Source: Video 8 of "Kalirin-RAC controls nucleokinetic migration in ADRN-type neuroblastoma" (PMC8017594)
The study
The authors use RNAi, inhibitors and time-lapse imaging to ask how cultured human neuroblastoma cells of the adrenergic (ADRN) type migrate, how the nucleus is positioned as the cell moves, and which genes are involved.

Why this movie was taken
To test whether TP53, which is usually not mutated in neuroblastoma, has a part in this migration. The cells are IMR-32_NM: IMR-32 cells (ADRN type, wild-type TP53) expressing histone H2B fused to a fluorescent protein as a nuclear marker. Left column: control siRNA. Right column: TP53 siRNA. Top row: transmitted-light view of the cells. Bottom row: nuclei, grey on black (they look like segmented masks; the paper does not say so for this movie). The related tracking was done after 48 h of RNAi; the caption does not state the time for this movie. The printed clock runs from 0 to 745 min over 150 frames, so about 5 min per frame. Scale bar 100 µm.

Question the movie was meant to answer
How do the movement and appearance of cells given TP53 siRNA compare with those of control cells?

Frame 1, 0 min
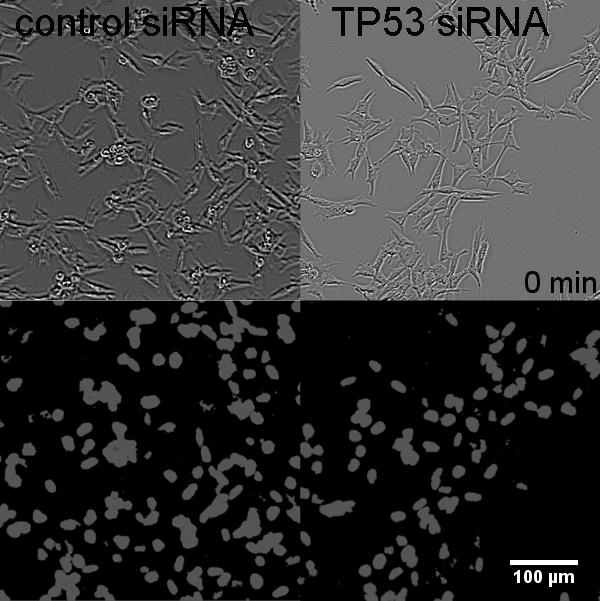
Neuroblastoma cells of the ADRN type resemble sympathetic neuron precursors and crawl by extending processes that grip the substrate, then bringing the cell body and nucleus forward. Histone H2B binds chromatin, so each labelled nucleus reports where the cell's bulkiest cargo goes. IMR-32 cells carry wild-type p53, a transcription factor best known for stress-induced arrest and death; in other cell types it also influences Rho-family GTPases and hence the cytoskeleton. Depleting it asks whether basal p53 also shapes migration here.

The two populations already differ, probably because the siRNA acted before filming began. Control cells are mostly slender and spindle-shaped, and they sit in a dense network with many round, refractile cells, single or heaped in clumps; these could be loosely attached, dividing or dying. The TP53 siRNA cells look flatter and more polygonal, with several tapered corners, and few are round. They are also sparser, with open substrate beside them, so crowding could account for part of the shape difference, and the harsher contrast of the control view may exaggerate its narrow outlines.

Nuclei are mostly compact ovals in both; the large lobed patches, commoner in the control, lie where cells clump and are probably several nuclei merged in the mask. Movement cannot yet be judged.

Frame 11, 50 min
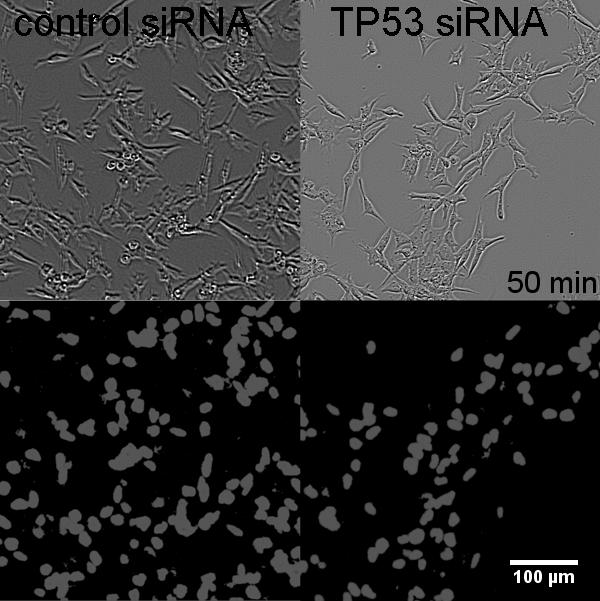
Both populations are actively migrating, so losing p53 has not stopped these cells from moving. In each, nuclei have shifted by one to a few nuclear lengths in 50 min while the cells rearranged their contacts. At the open border of the TP53 siRNA group, a polygonal, multi-cornered cell became long and narrow, and its nucleus moved roughly 50 µm, mostly in the first half hour, then nearly paused. Such a run and pause suggests that actomyosin contraction or microtubule motors pull the nucleus along a stretched process, though neither is labelled.

The flat, polygonal shape noted earlier is thus at least partly a passing state, not a fixed knockdown phenotype.

In the control, one large nuclear patch separated into individual nuclei as its clump loosened, confirming that it was several cells; the central clump, with refractile cells, persists. Round cells remain commoner in the control. Crowding makes control nuclei harder to follow, but those that can be followed moved slightly farther, a median of about 8 µm per 15 min against 7 µm after knockdown.

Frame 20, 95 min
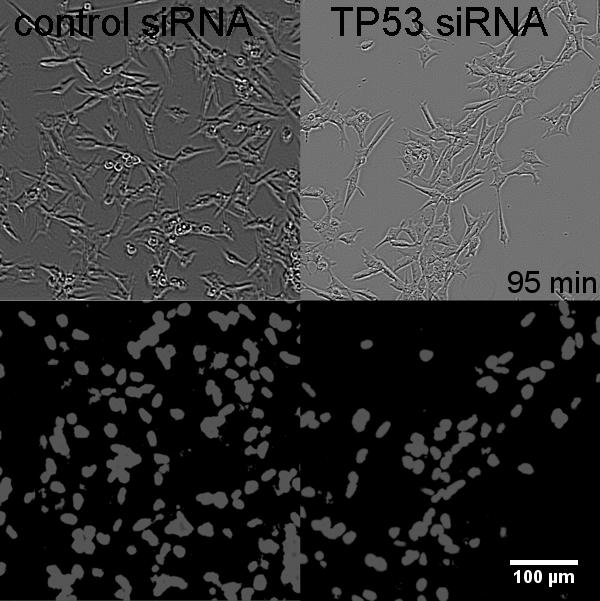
Cells in both populations keep switching between gripping, stretching and letting go, and individual cells still migrate well with or without p53. At the open border of the TP53 siRNA group, the stretched cell resumed its advance. Its nucleus moved another 30 µm or so and sits near the free end, while a thin trailing process still reaches its neighbours, probably because rear adhesions or cell contacts release late. An isolated knockdown cell crawled about 45 µm, mostly between 60 and 80 min, whereas another drew in its processes, became a smooth oval and barely moved. Contact with neighbours is therefore not required for movement.

Control cells move too: elongated nuclei lined up in a file travelled along a shared axis and bunched together, the rearmost moving tens of micrometres. One crowded group dispersed while another gathered, so clumps turn over.

Four refractile cells in the central control clump stayed round and nearly stationary throughout, which fits poor attachment or ill health better than ordinary mitosis. Over the group, nuclei that can be followed cover more ground in the control, a median of about 9 µm per 15 min against 6 µm after knockdown, although single knockdown cells travel as far.

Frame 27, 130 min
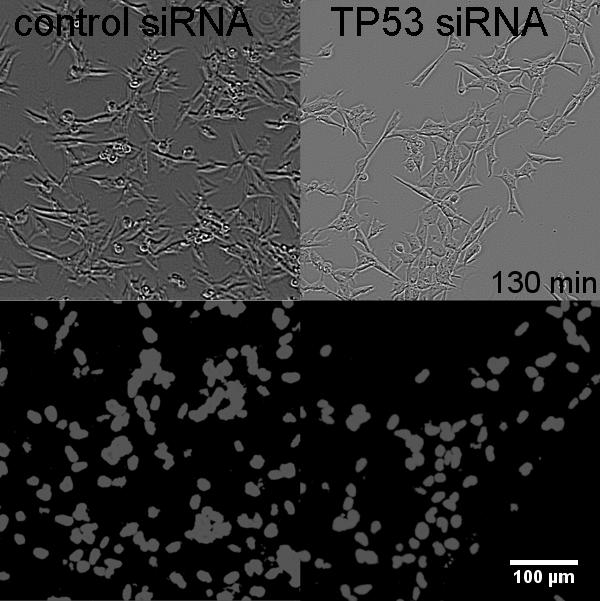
Neuroblastoma cells depleted of p53 migrate in bursts, and advance is reversible. At the open border of the TP53 siRNA group, the stretched cell held its outer tip until 100 min, then snapped back: its nucleus returned about 60 µm toward its neighbours within five minutes, and the cell then pushed out again by roughly 25 µm. This corrects my reading of its long process as a rear about to release: that end kept its grip, so stored tension probably drew the cell back once the outer adhesions gave way. The oval knockdown cell that had stalled travelled roughly 60 µm alone, so its rounding was a pause. A nearby multi-cornered cell stretched into a long spindle; it has almost no nuclear mask, so its nucleus cannot be followed, while the neighbour beside it kept its nucleus in place.

Control cells also moved, and more gathered than scattered: neighbouring nuclei converged into larger patches, opening gaps between clusters, while the refractile clump persisted.

Several isolated round cells have now appeared among the knockdown cells, possibly entering mitosis or detaching; the masks cannot resolve which. Control cells cluster more and their nuclei move somewhat farther (median about 8 against 6 µm per 15 min), but control density could explain the clustering.

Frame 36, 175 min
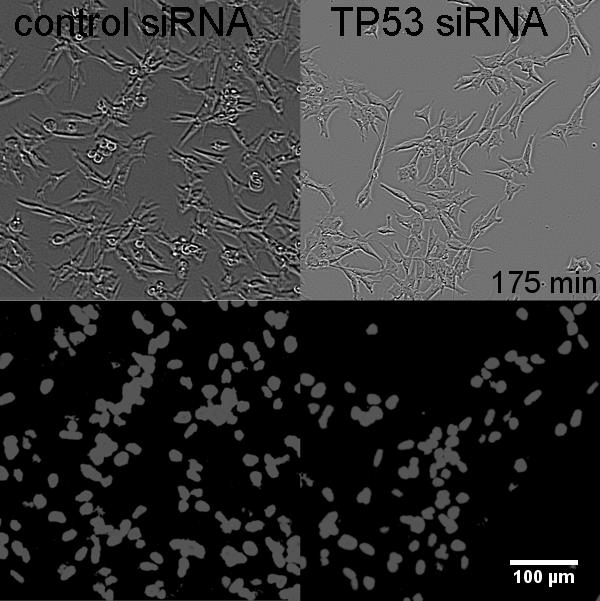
Single cells and groups both keep remodelling their attachments, and p53-depleted cells can move fast without neighbours. An isolated knockdown cell carried its nucleus about 85 µm in the first 40 min, then slipped back some 15 µm. The long spindle cell at the open border still held its place at 145 min, and by 155 min it had probably shortened into its neighbours. Elsewhere, knockdown cells link end to end in a chain more than 150 µm long: one is stretched thin between a cluster and other nucleated cells at the free end, with its nucleus elongated midway, as expected if it is pulled from both sides.

In the control, neighbouring clumps fused into a diagonal chain by about 170 min while two other large groups reorganised and shed cells. The four refractile cells shifted only some 20 µm. A new pair of touching round cells could be a division or simply two neighbours.

Most rounded knockdown cells are no longer evident, so that rounding was transient or the cells detached. Knockdown cells also gather in groups separated by gaps, which weakens my earlier clustering contrast. The difference in displacement is small here, about 8 against 8 µm per 15 min by median, so it is not constant.

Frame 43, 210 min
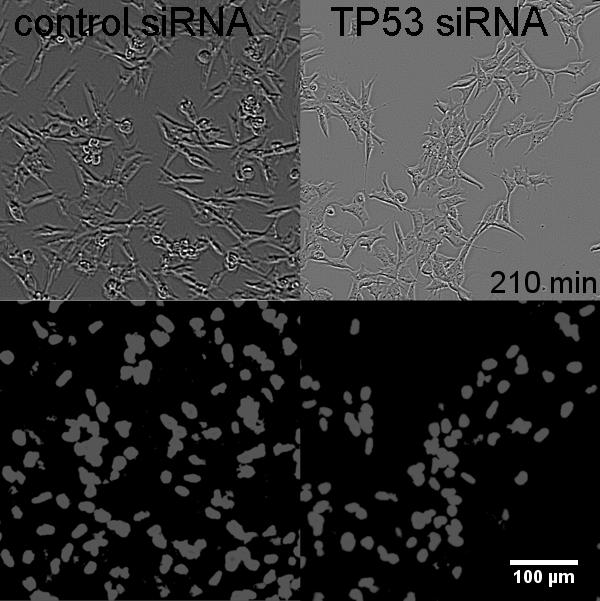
Neuroblastoma cells are pulling on one another as well as on the substrate, and links between groups break in both populations. In the control, the diagonal chain parted at about 190 min: its upper cells drew together, while the lower cells joined the group around the four refractile cells. Those cells shifted only about 15 µm, possibly dragged by their neighbours. Another control clump split, and its refractile heap travelled some 30-35 µm. Travel of that kind shows that round cells can be carried by a moving group, so a displaced nucleus need not mean an active crawler.

Among p53-depleted cells, the stretched member of the chain let go of the cells at its free end between about 195 and 200 min and shortened toward its cluster, leaving a thin tail; the cells it released stayed behind with their own nuclei. Its nucleus moved only about 20 µm and finished at the cluster's edge, as expected if contraction continues after a cell-cell link yields. Elsewhere, knockdown groups bridged into a longer network. A few round cells have reappeared, again possibly mitotic or detaching.

Control nuclei again covered more ground, a median of about 8 µm per 15 min against 7 µm.

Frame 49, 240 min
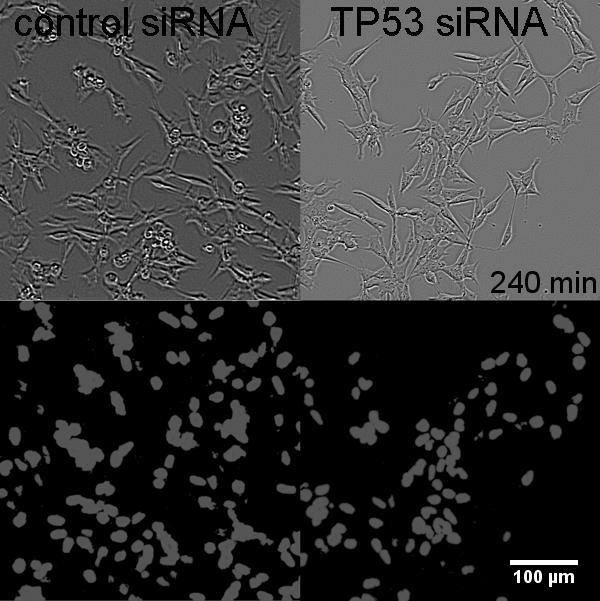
Cell-cell adhesion and contraction are drawing neighbours into compact groups in both populations. In the control, two or three nuclei left the edge of the central clump and met a lone elongated cell by about 240 min, building a new cluster with refractile cells in it. Another refractile heap low in the field shifted some 40 µm as a unit, while the four refractile cells moved only about 15 µm.

Among p53-depleted cells, an elongated group withdrew its long tail and became a star, with about five nuclei packed at its centre and spread tips outside, as expected when cells pull inward while their edges still grip. At the open border, a nucleus travelled about 30 µm outward in a spindle cell still tethered to neighbours by a thin strand, so outward crawling continues too.

The earlier round knockdown cells have mostly gone, without a clear daughter pair. Knockdown groups stay flat, whereas control groups pile up. Crowding could explain this, or perhaps better adhesion or survival without p53. Followed nuclei moved a median of about 9 µm per 15 min in the control and 7 µm after knockdown.

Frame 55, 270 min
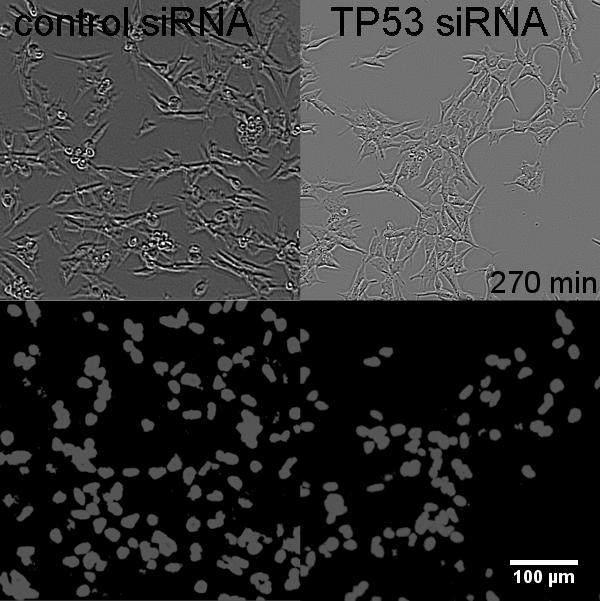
Adhesions between groups are being traded rapidly in both populations. Among p53-depleted cells, the star-shaped cluster spread toward the main network and merged with it by 270 min, while two spindle cells above it lost their link and now travel as a free pair. The cluster's compact state was therefore temporary. At the open border, the thin strand gave way at about 250-255 min: the inner cell drew into a compact, many-cornered shape, while the tethered nucleus continued about 60 µm outward in all, as expected when tension in a shared process is released.

In the control, the new cluster I described at 240 min came apart, its nuclei leaving in opposite directions, some into a file of elongated cells beside the central clump. One nucleus left that clump's edge and moved nearly 60 µm, ending in an isolated cell. A refractile heap packed tighter, while the four refractile cells barely moved.

Control cells thus disperse as well as pile up, and their nuclei are displaced more, a median of about 10 µm per 15 min against 7 µm after knockdown.

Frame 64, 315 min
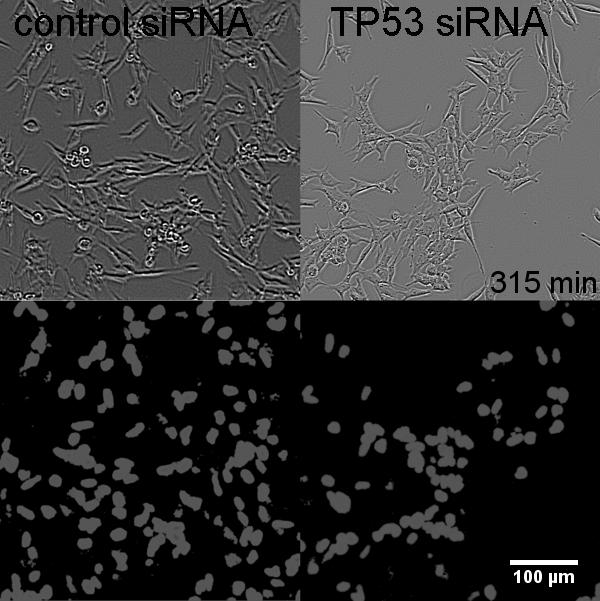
Both populations keep making and breaking contacts, so a line of cells can form and come apart within half an hour, with or without p53. In the control, the file beside the central clump closed up until its nuclei nearly touched at about 285-290 min, then split by 300 min, some nuclei joining cells near the clump and others leaving as a short row. Inward pulling followed by loss of a weak junction would explain this. A refractile heap moved about 30 µm, and fewer round cells remain visible in it; the four refractile cells stayed put.

Among p53-depleted cells, the free pair stretched until its nuclei were about 60 µm apart, then by 300 min they closed up, the rear nucleus moving some 70 µm in ten minutes, about 50 µm of it within five. No other nucleus lay near, so this was the same cell, and it resembles earlier releases of stored tension. A spindle cell left the network, while another group sent an arm and a nucleus into open space. Lower down, knockdown nuclei packed into a continuous band.

Despite such leaps, the typical followed nucleus moved less after knockdown, about 6 µm per 15 min against 8-9 µm in the control.

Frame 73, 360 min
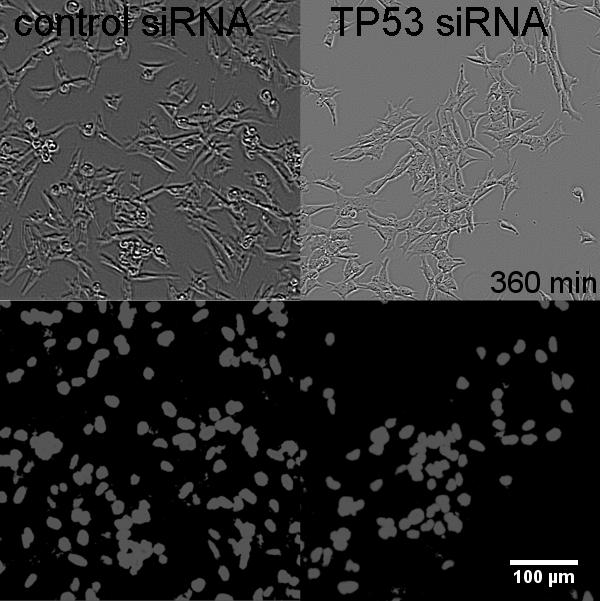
Both populations are still contracting into groups, loosening and re-linking. In the control, the four refractile cells I had described as nearly stationary finally travelled about 50 µm, nearly all of it after 330 min, while the nuclei around them packed into one compact patch. The lower refractile heap moved about 50 µm over the same half hour. Both support round cells being carried by adherent neighbours, so immobility is not intrinsic to them. The long bundle of aligned control cells broke up, and its members probably joined neighbouring clusters.

Among p53-depleted cells, one withdrew its long tail from open space, and the small free island reached the main network by about 345-360 min, its nucleus advancing only some 25 µm; outstretched processes probably closed most of the gap. The nuclear band loosened into groups, so that packing was also temporary. A few isolated knockdown cells lack a matching nuclear mask, perhaps from weak H2B expression or missed segmentation, so nuclei alone undercount cells.

The populations now differ more clearly: followed nuclei moved a median of about 10 µm per 15 min in the control and 7 µm after knockdown.

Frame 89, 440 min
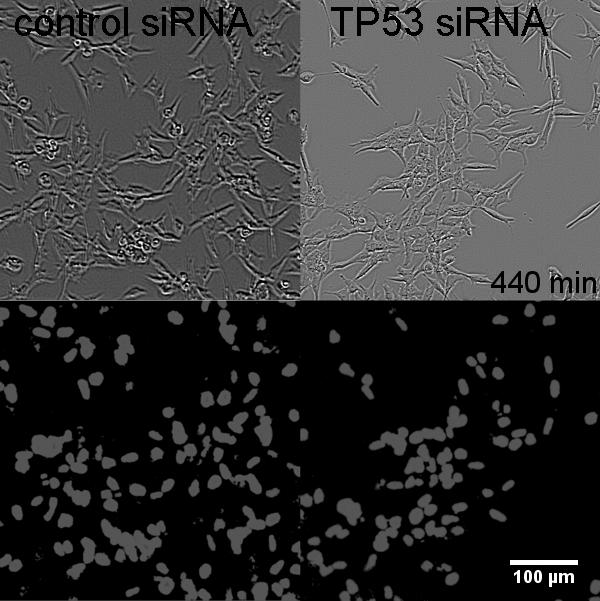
Traction and contraction still set the outcome in both populations, now moving whole islands as well as single cells. In the p53-depleted group, a small island far from the main network stretched into a line by about 415 min, then drew together and ended roughly 50 µm further into open space, still joined by a thin strand to a round cell behind. Its front adhesions probably held better than its rear ones. The upper cells pulled apart into a separate cluster, while spindle cells with nuclei in single file formed a new bridge beside it. Nuclei along another edge of the network packed into a row as its outstretched tip withdrew.

Control cells in the upper field gathered by 415-425 min and then partly separated; elsewhere a patch of nuclei formed, loosened and re-formed before dispersing. The four refractile cells stopped again, so their earlier travel was a brief episode, as passive transport predicts. Individual control nuclei nevertheless still moved farther, a median of about 9-10 µm per 15 min against 7 µm after knockdown.

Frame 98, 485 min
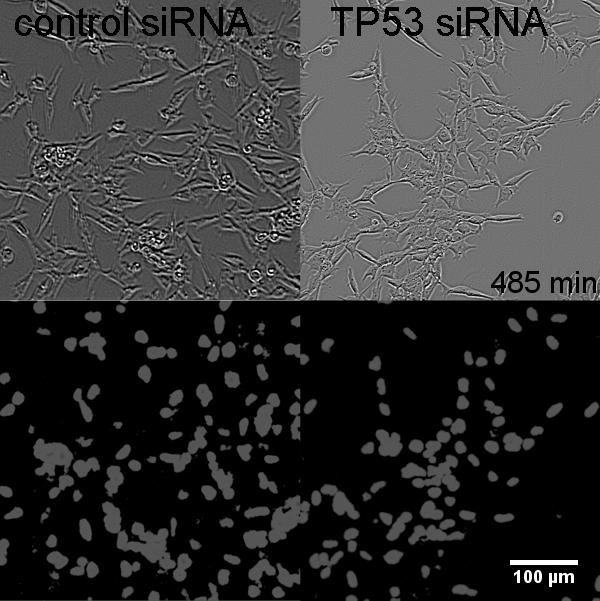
Adhesion and contraction are now joining separate p53-depleted groups into a network. The far island kept crossing its gap and linked to the main network by about 470 min, its three clustered nuclei spreading into single file along the new arm. The round cell behind it was apparently drawn some 80 µm along their shared strand and then spread at the arm's end. This supports front adhesions outlasting the rear ones, with tension moving a poorly attached cell. Meanwhile the upper nuclear file broke up.

A lone knockdown spindle cell in open space shortened, re-extended, then was round by 480 min. It could be entering mitosis or detaching; with almost no mask, its chromatin cannot decide.

In the control, nuclei drew back from between the central and lower clumps, leaving a ring around a nucleus-poor gap. The clump around the four refractile cells now holds more bright round cells, and another heap appeared at the field's edge by 480 min, probably moving in from outside. Heaping remains more obvious in the control, whose separate nuclei also move farther, a median of about 10 µm per 15 min against 7 µm.

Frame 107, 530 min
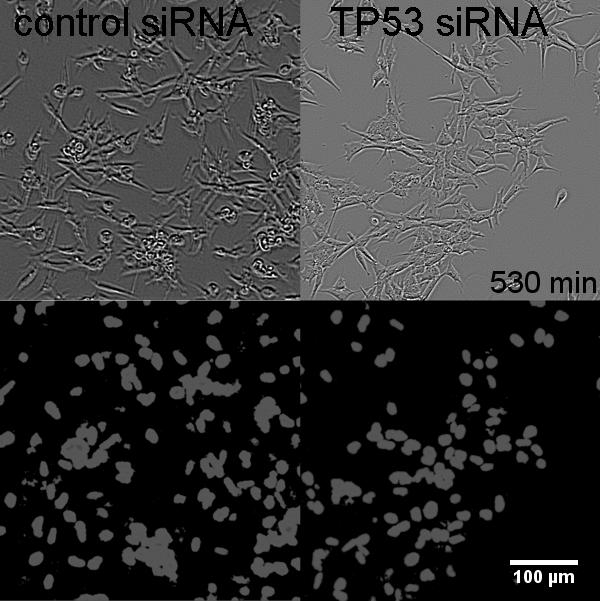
Neuroblastoma cells in both populations are still trading contraction for re-spreading, and the lone knockdown cell shows that rounding can be reversed. It stayed round only until about 490 min and had spread again by 500 min beside the tip of a long process from a border spindle cell. It then crawled about 55 µm as a spindle by 520 min and slipped back some 30 µm into a short teardrop. Only one cell is visible and the rounding was brief, so temporary loss of adhesion fits better than the mitosis I suggested, although its chromatin remains almost unreported.

The border spindle cell withdrew that process, and its nucleus recoiled about 30 µm by 510 min. Another nucleus beside it advanced about 50 µm, and a chain of cells now almost reaches the next arm of the network.

In the control, the ring opened between about 500 and 520 min: nuclei on one side joined a refractile clump, which shifted some 20-25 µm, while others withdrew the opposite way. Above, nuclei converged after 510 min into a bundle of elongated cells, probably drawn together through cell contacts. Control cells still heap more, and their followed nuclei moved a median of about 10 µm per 15 min against 6 µm.

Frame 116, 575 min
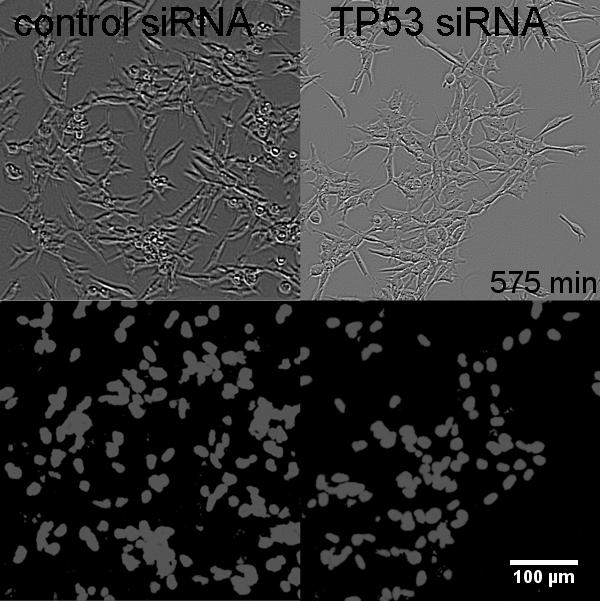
Cells in both populations are still switching between gripping and letting go, and refractile control cells are again carried by moving groups. One refractile heap crossed much of the nucleus-poor gap, its nuclei moving about 50 µm fairly steadily before partly separating by 575 min beside elongated cells, which probably pulled it. The four long-followed refractile cells shifted some 35 µm as the compact nuclei around them spread into a looser, elongated group. The upper nuclear bundle broke apart by 545 min, and its nuclei rearranged with neighbours into a broad arc, so that gathering was temporary too.

The p53-depleted chain at the open border completed its link with the next arm by about 550-560 min. Its nuclei lie in single file along a continuous margin, as expected for cells under shared tension. The lone knockdown cell rounded again at 540-545 min and was spreading by 550 min, then became a spindle roughly 45 µm from its 530 min position. A second brief, reversible rounding, with no daughter visible, strengthens transient de-adhesion over mitosis.

The gap in movement has widened: followed control nuclei moved a median of nearly 12 µm per 15 min, knockdown nuclei about 6 µm.

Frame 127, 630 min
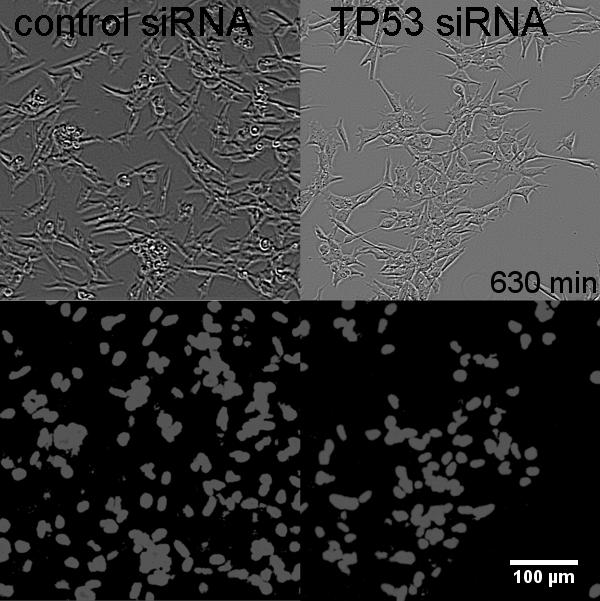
Cells given TP53 siRNA are reaching across gaps with long processes while their nuclei lag behind, so protrusion and nuclear transport are separable steps. One sent a process out of the network almost to the tip of an upper group, yet its nucleus barely moved. A long arm at the open border also lengthened outward, while the nuclei at its base stayed put or slipped back slightly; the arm may be a cell without an H2B mask, so it is weaker evidence of lag. Along the margin, the single file of nuclei broke up and several bunched further inward, so that link under tension did not stay extended.

The lone knockdown cell crawled back and reached the network's margin by about 605 min. The many-cornered cell above the long arm is a different one, a spindle cell that left the network at about 585 min while the lone cell was still in the open.

In the control, the loosened nuclei around the long-followed refractile cells packed again by about 595-600 min, spread briefly and ended in a rounded patch beneath a heap of bright cells, consistent with repeated contraction. Lower down, another nuclear band formed and dispersed. Heaping remains a control feature, and control nuclei still move farther (median about 11 against 6 µm per 15 min).

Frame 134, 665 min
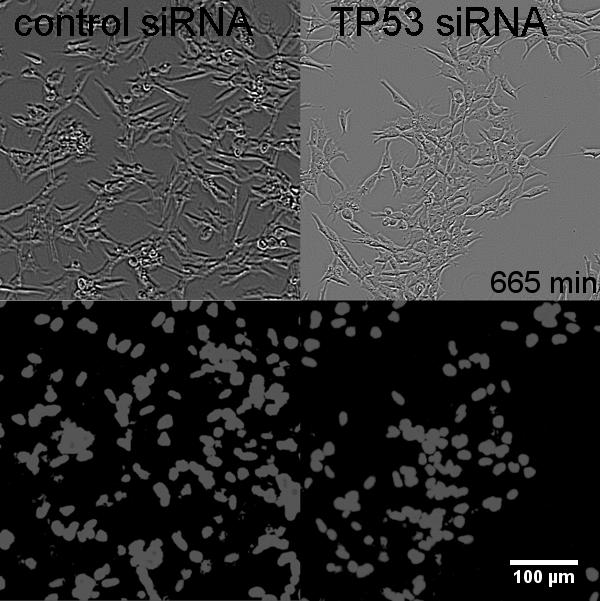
Contacts and long processes in both populations are still under tension, and reaching across a gap does not guarantee joining. The TP53 siRNA cell that had nearly touched the upper group became a shorter, thicker spindle with its nucleus advancing only about 10 µm, while the opposing process from the upper group withdrew. The long arm at the open border thinned by about 640 min into a fine process ending in a spread cell farther out, so the arm was probably a cell leaving the network with its rear still tethered. The many-cornered cell nearby became a spindle. Both lack clear H2B masks, so their nuclei cannot be followed. Lower in the network, a clumped group stretched into an aligned bundle, and its nuclei spread into a file.

In the control, one compact nuclear patch elongated and divided into smaller groups. Other nuclei gathered by 650 min and were strung into an arc around a gap by 665 min. The lower refractile heap loosened, whereas the long-followed clump stayed packed with little displacement. Another heap appeared at the edge, probably arriving from outside. Control heaping persists, with nuclei moving a median of about 10 µm per 15 min against 6 µm after knockdown.

